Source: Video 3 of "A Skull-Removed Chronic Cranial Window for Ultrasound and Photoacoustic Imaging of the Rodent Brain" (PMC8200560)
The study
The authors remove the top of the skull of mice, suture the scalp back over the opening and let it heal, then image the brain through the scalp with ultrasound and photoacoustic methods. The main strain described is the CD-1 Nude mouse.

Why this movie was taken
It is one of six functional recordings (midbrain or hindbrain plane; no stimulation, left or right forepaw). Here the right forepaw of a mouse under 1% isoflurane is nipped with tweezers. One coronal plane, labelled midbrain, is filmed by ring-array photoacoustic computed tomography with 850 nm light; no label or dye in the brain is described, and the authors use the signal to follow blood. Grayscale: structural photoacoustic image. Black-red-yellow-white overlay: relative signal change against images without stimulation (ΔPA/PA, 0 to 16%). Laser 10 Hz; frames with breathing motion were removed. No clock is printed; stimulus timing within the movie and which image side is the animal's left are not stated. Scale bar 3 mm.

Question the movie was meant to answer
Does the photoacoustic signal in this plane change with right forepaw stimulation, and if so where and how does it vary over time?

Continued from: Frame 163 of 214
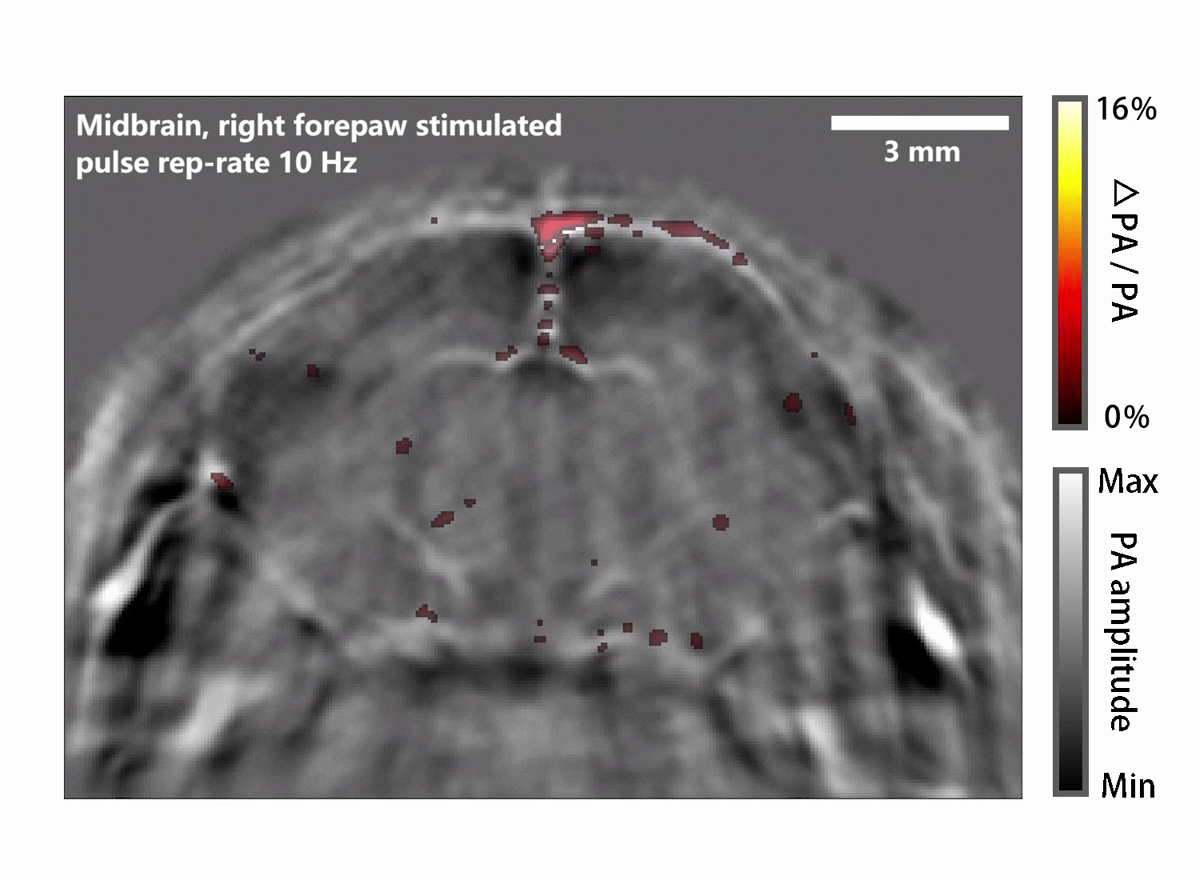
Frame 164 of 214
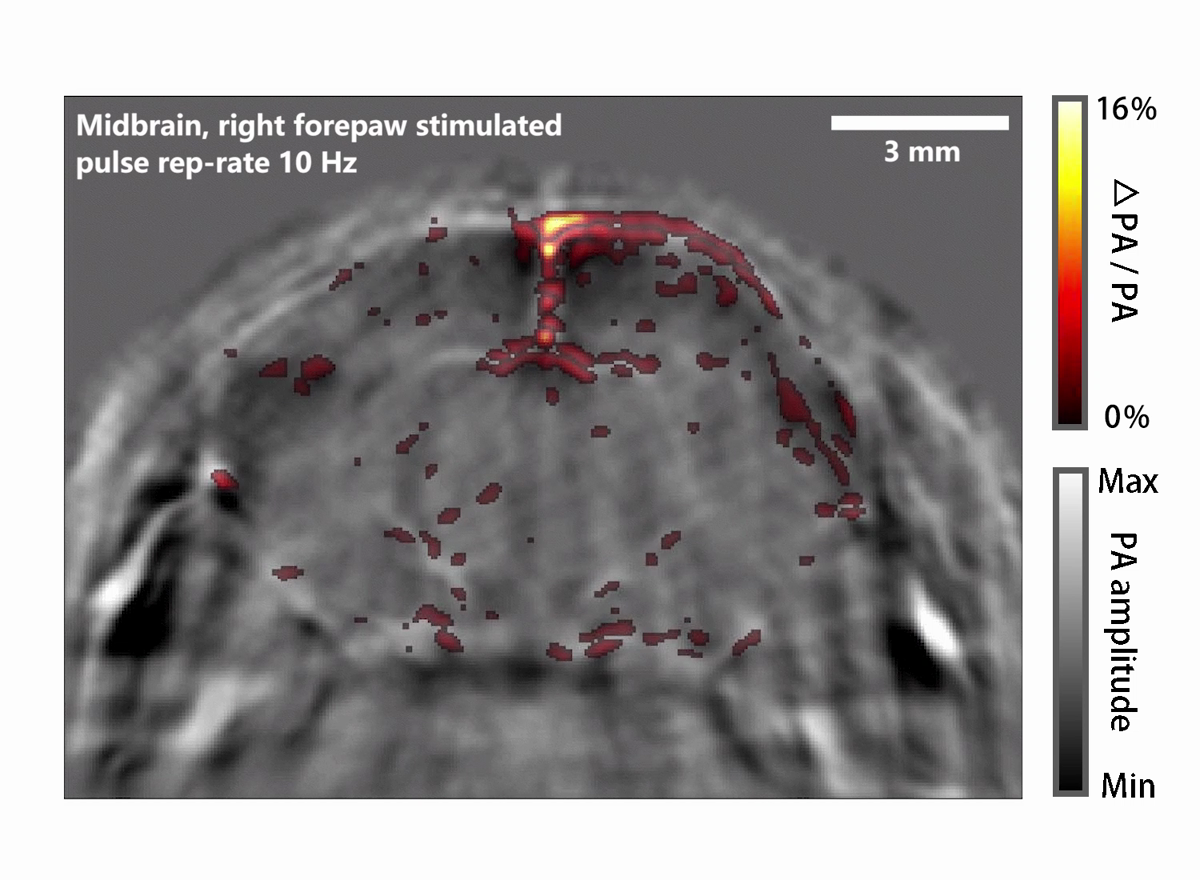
Blood signal has surged across the section in a single step, from a weak 5% at the presumed sagittal sinus to about 13–14%, rivalling the strongest earlier surge. Fissure vessels refilled down to a bright spot at their base, both arms of the arched structure rose, and the broken remnants on the dorsal surface became a continuous double band. Outer-cortex patches on that side lengthened into streaks, while patches also grew in the opposite outer cortex and at the skull base.

Arterioles answering local neurons would hardly dilate so widely in one step, unless removed breathing frames hide time. A breath or pulse shifting vessels or raising venous filling is likelier, and the paired bands fit displaced or widened vessels. A nip-triggered flinch or pressure rise remains possible.

The sinus and the point just below it, which had moved separately shortly before, rose together here.

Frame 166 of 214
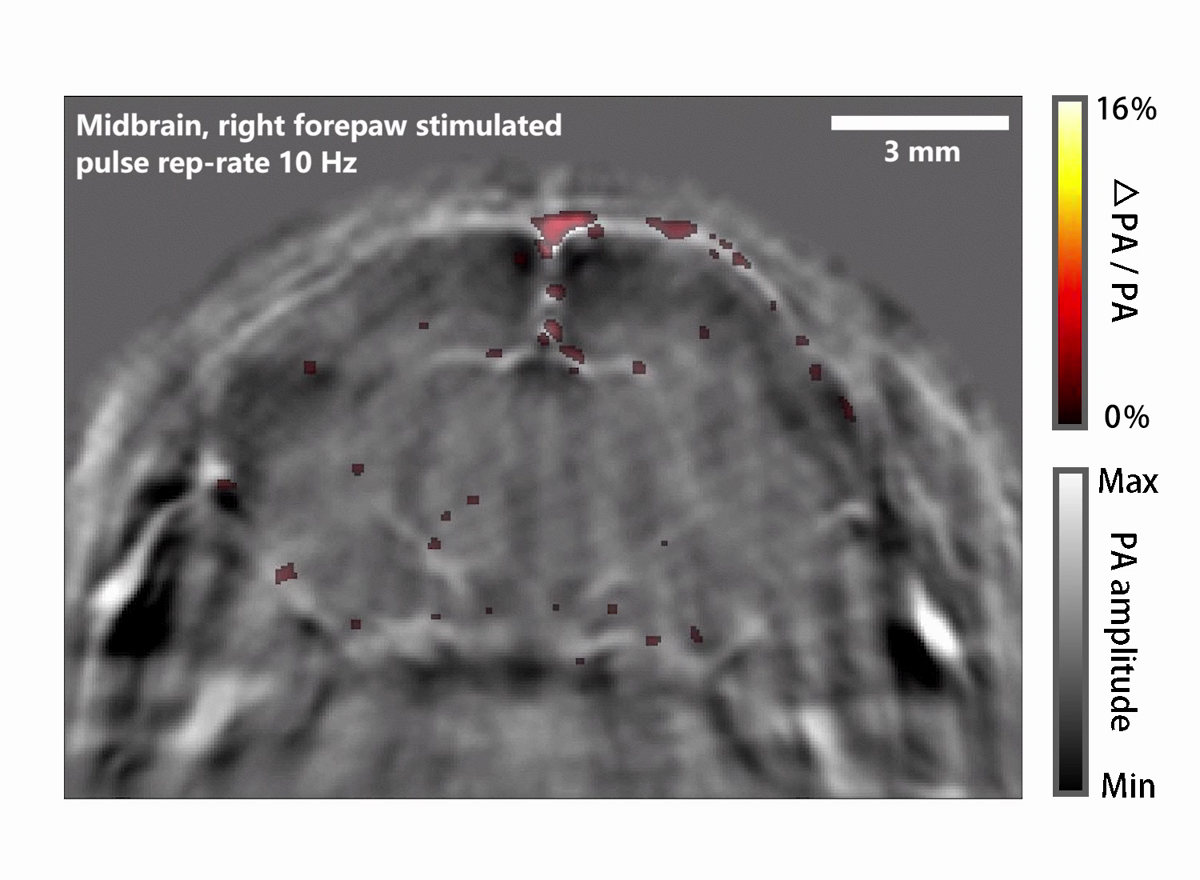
The second large surge was as short-lived as the first: the blood signal stayed up for one held image, then fell in a single step. The presumed sagittal sinus dropped from about 13–14% to roughly 4%, close to its level just before the surge. Fissure vessels keep only isolated spots, the arms of the arched structure have nearly lost their rise, and the continuous dorsal band has broken into fragments.

Outer-cortex streaks collapsed to specks in both hemispheres, and skull-base patches shrank with them. Neither cortex therefore retained the lasting local rise expected as dilated arterioles relax over seconds, unless removed breathing frames hide time. An abrupt rise and equally abrupt fall fits a breath or pulse briefly shifting vessels or venous filling, or a pulse-to-pulse change in light. A single flinch to the nip is possible, but a sustained nip-evoked pressure rise now looks less likely as the cause of this surge.

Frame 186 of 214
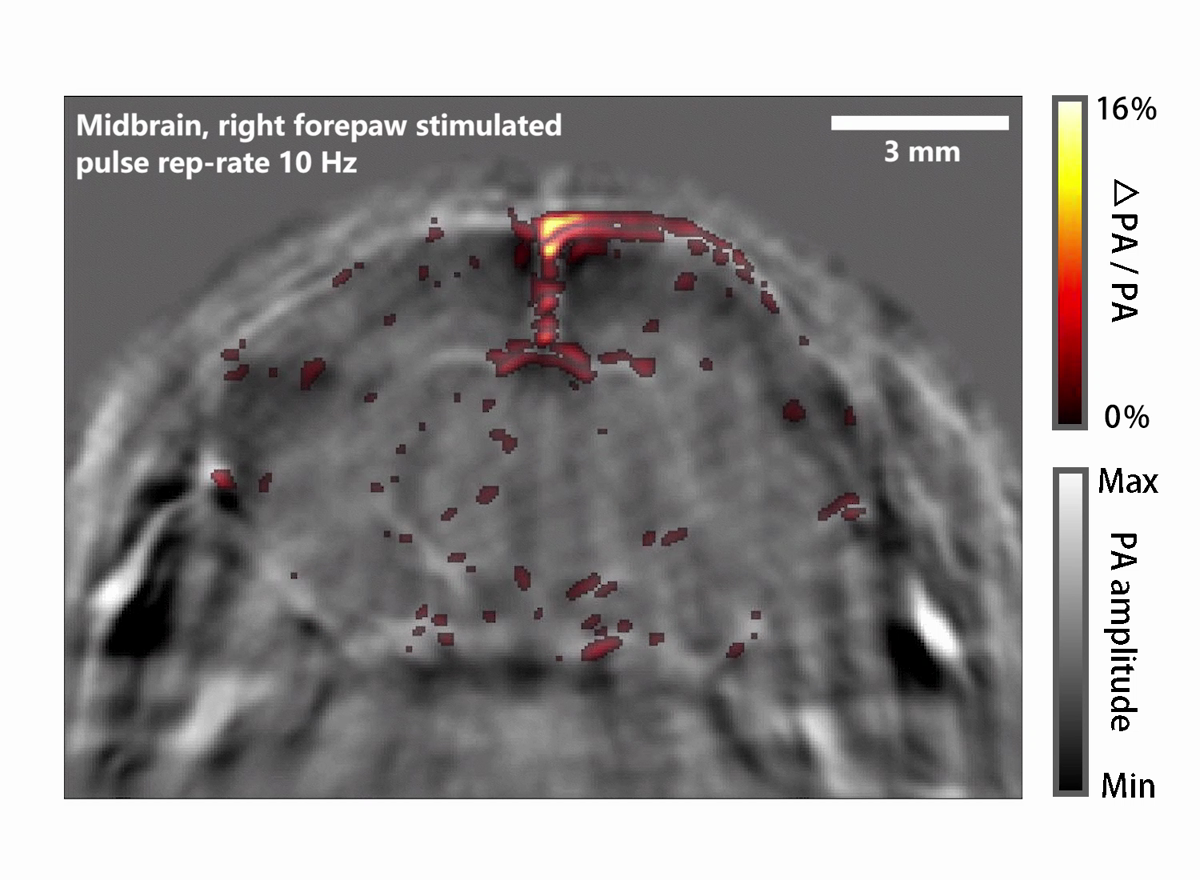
The blood signal kept swinging, and the current high phase is another recurrence rather than a delayed response. It rebounded after the surge, sagged, partly recovered, collapsed to two small flanks of the presumed sagittal sinus, then climbed over three successive images from about 8% to 13%. The arched structure filled into a nearly continuous band in the first of these, before the sinus peaked, so it shows no lag that would suggest slow venous filling. If each image is one pulse, even this stepwise climb took only a few tenths of a second.

A small spot beside a bright vessel at the outer edge of the less active hemisphere weakened but stayed visible as the sinus collapsed and the arch lost its rise completely. That vessel possibly has partly separate filling or motion, and its side argues against assigning it to the response suspected in the other hemisphere. Scattered specks in both hemispheres multiply in high phases, so some of the fluctuation is shared across the section: light delivery, motion or systemic blood volume. No deep nucleus or cortical territory shows a coherent, sustained rise attributable to the forepaw.

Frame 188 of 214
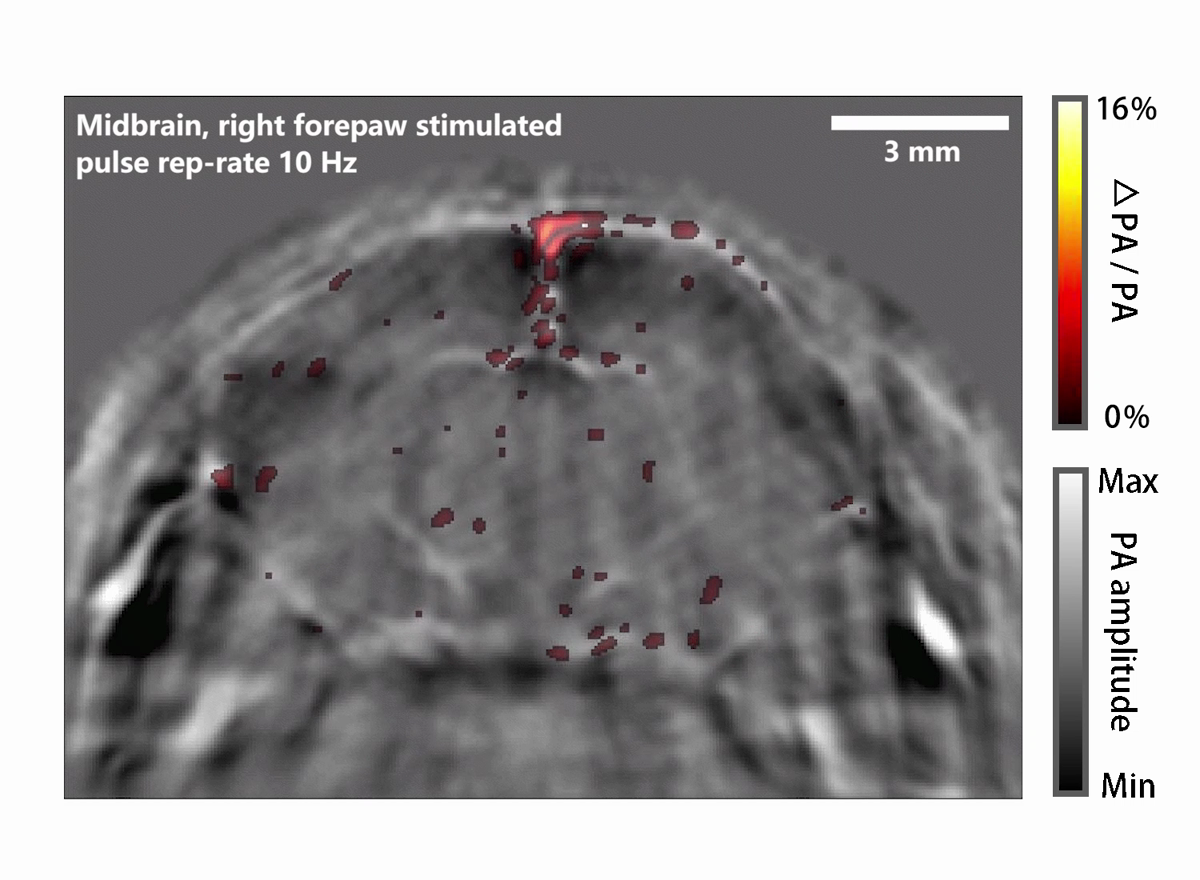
The blood signal has dropped partway in one step, ending the high phase without a gradual decline. The presumed sagittal sinus fell from about 13% to roughly 7–8%, its dorsal band shortened to a stub with scattered remnants, and the nearly continuous arched structure broke into small spots. Sinus and arch fell in the same step, as expected if one process drives both.

Along the fissure, the remaining rise lies mostly on the flank facing the less active hemisphere, which would fit a slightly displaced vessel. The spot beside the outer-edge vessel of that hemisphere persists at a slightly lower level, and its neighbour enlarged while the midline fell; dimmer light alone would not easily do that, though the change is close to noise. Deep specks mostly changed place, and no cortical or thalamic territory kept a coherent rise, so a forepaw response remains undemonstrated.

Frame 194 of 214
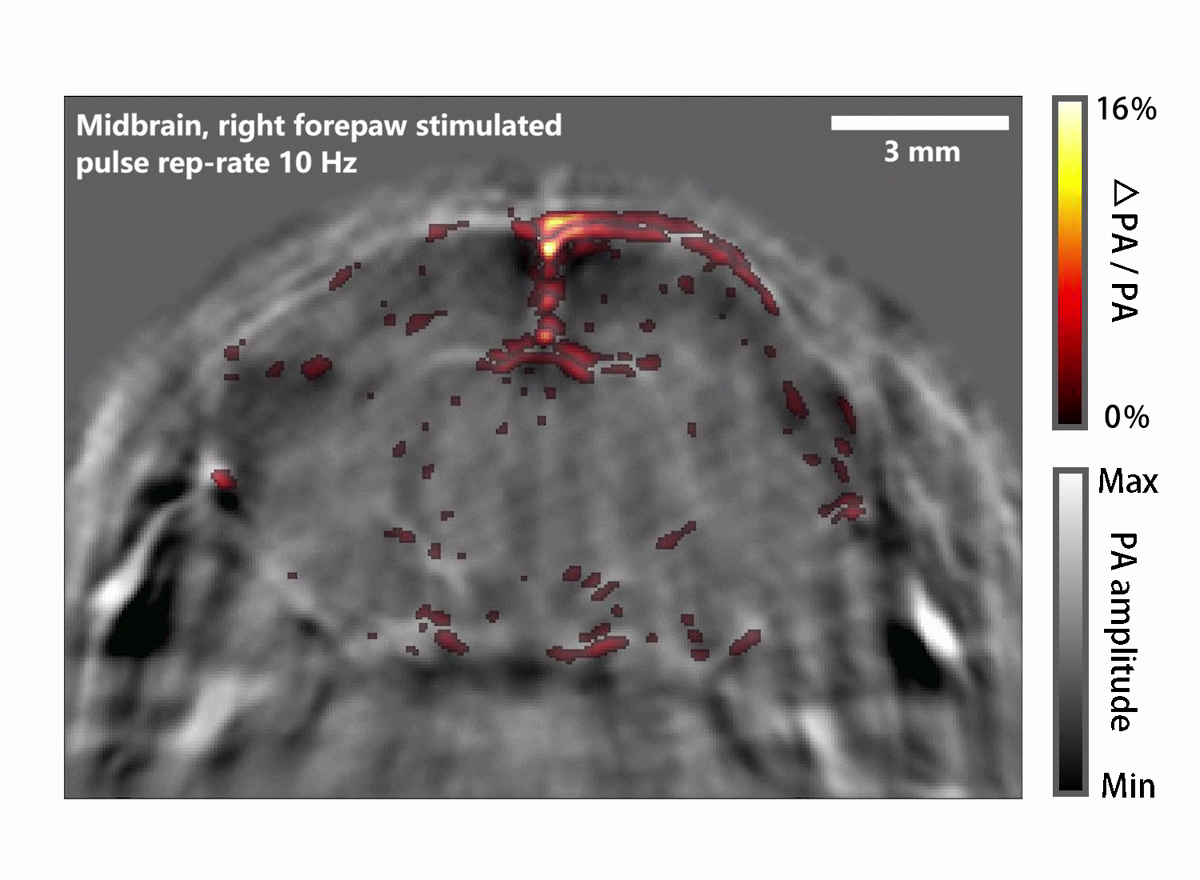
The vessels of this section emptied of excess signal, then surged again, swinging through almost the whole range seen in the movie within two displayed images. First the rise disappeared from the fissure, the arched structure and nearly all the dorsal surface, leaving a weak remnant mainly on the sinus flank facing the less active hemisphere. Then the presumed sagittal sinus and the point just below it reached about 14–15%, while the fissure, arch, dorsal surface, outer cortex and skull base rose together.

The arch now shows paired bands like those along the dorsal vessels, which would fit vessels slightly displaced or widened by breathing or pulse. Fluctuating light could add to the swing, though the one-sided remnant suggests it is not the only cause.

The spot at the outer-edge vessel of the less active hemisphere vanished and returned with the midline, weakening my case for its separate filling. Nothing here persists as a forepaw-driven cortical or thalamic response should.

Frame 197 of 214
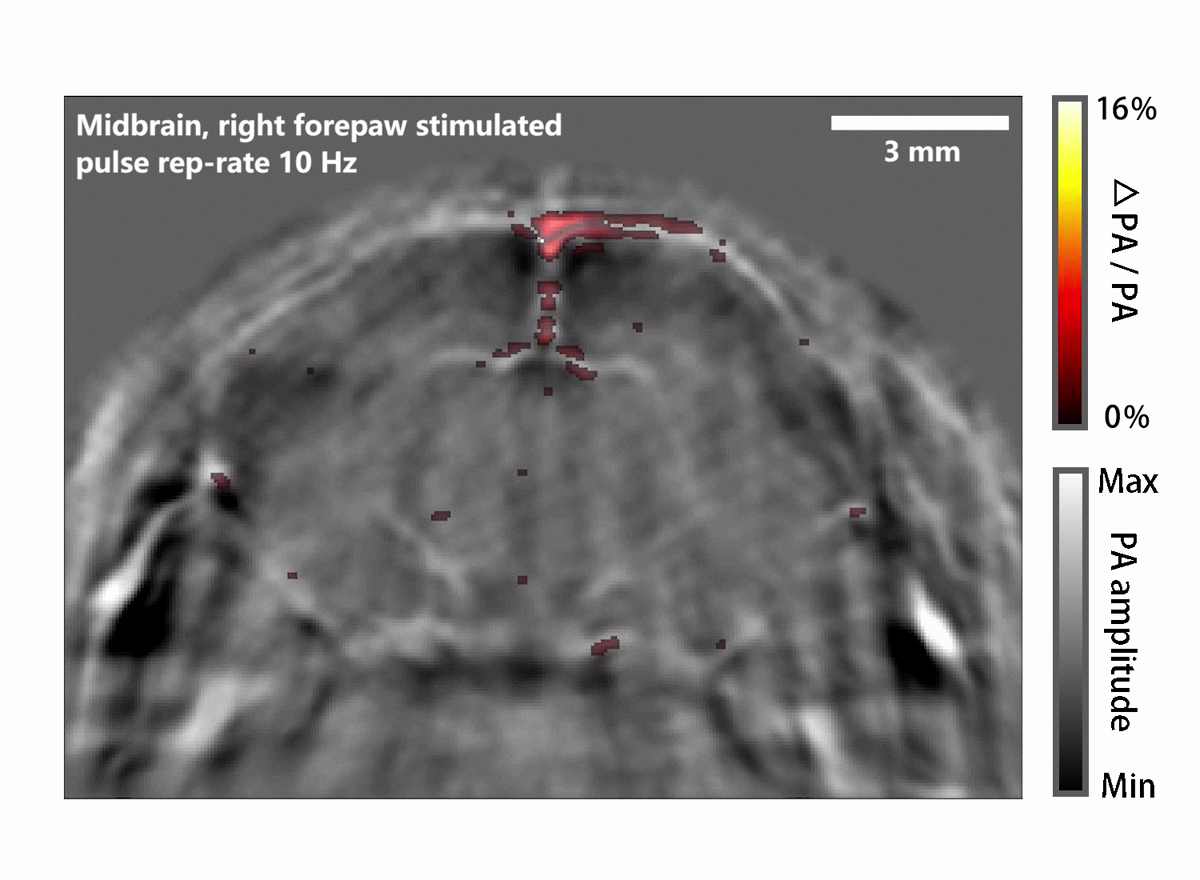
The blood signal has again fallen back from a surge almost as soon as it peaked, within three movie frames, so the third large surge was as transient as the first two. The presumed sagittal sinus dropped from about 14–15% to roughly 6–8%. The dorsal band kept only its part nearest the midline, and the fissure and arch broke into short segments. Almost all outer-cortex and skull-base patches disappeared from both hemispheres.

What survives is mostly what had risen most, so much of this step looks like one shared decrease across the section. Falling venous filling, vessels returning after a breath or pulse, or weaker light could each produce it. The point just below the sinus lost its lead as the hottest spot, hinting that slight vessel displacement contributed too.

The cortex and deep nuclei again kept no coherent rise, as a seconds-long forepaw response should, unless removed breathing frames hide time.

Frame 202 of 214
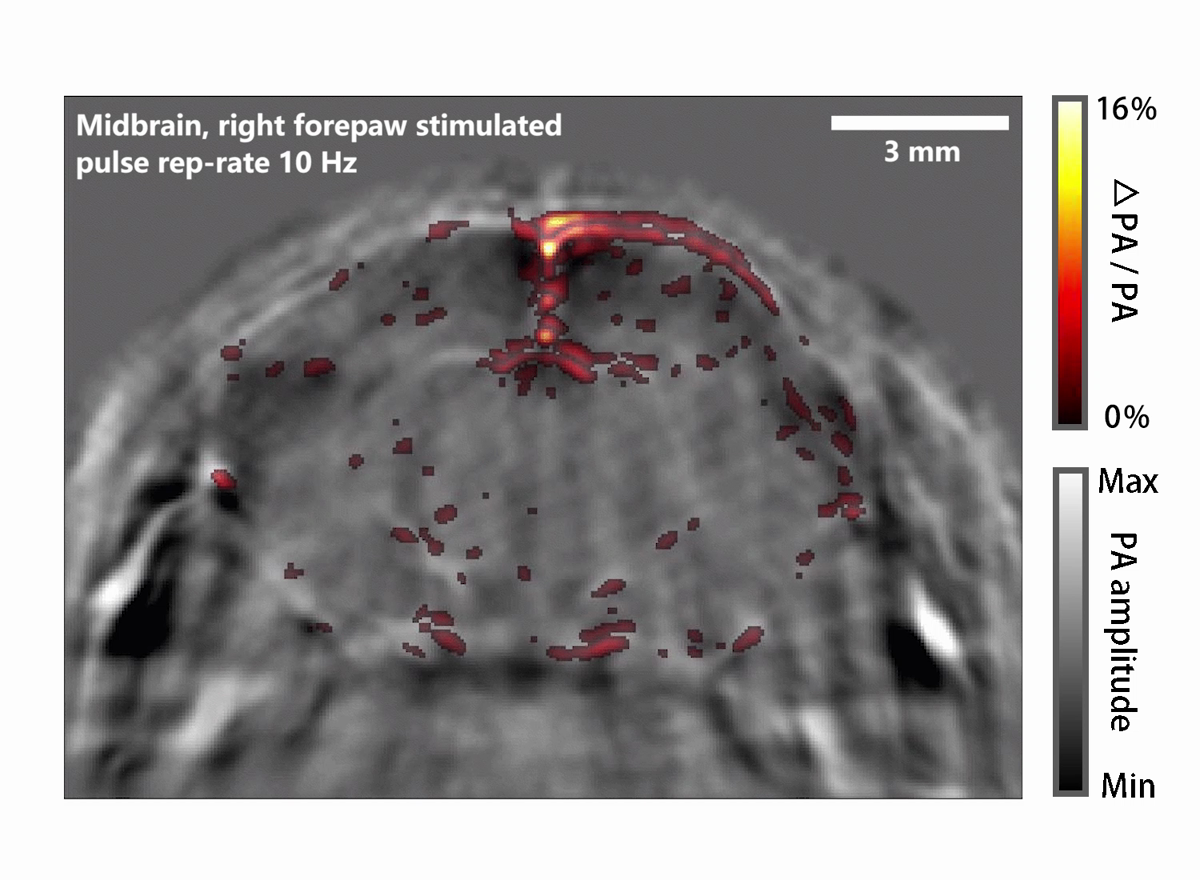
The blood signal dipped further, then surged again across the section in one step, so large surges keep recurring late in the movie. In the dip, the core of the presumed sagittal sinus lost its rise while its upper and lower flanks kept theirs. Small patches meanwhile appeared on the outer dorsal surface and outer cortex of the more active hemisphere. Weaker light alone should not spare such weak spots while erasing the sinus core, so vessel displacement or altered calibre probably contributes; this qualifies my last note's emphasis on one shared decrease.

In the surge, the point just below the sinus leads again at about 14–15%, a second peak marks the fissure base, and the arch and dorsal vessels show paired bands. Outer-cortex and skull-base patches multiply in both hemispheres. Breathing or pulse moving or filling vessels still fits better than local arterioles dilating to the forepaw, unless removed breathing frames hide time.

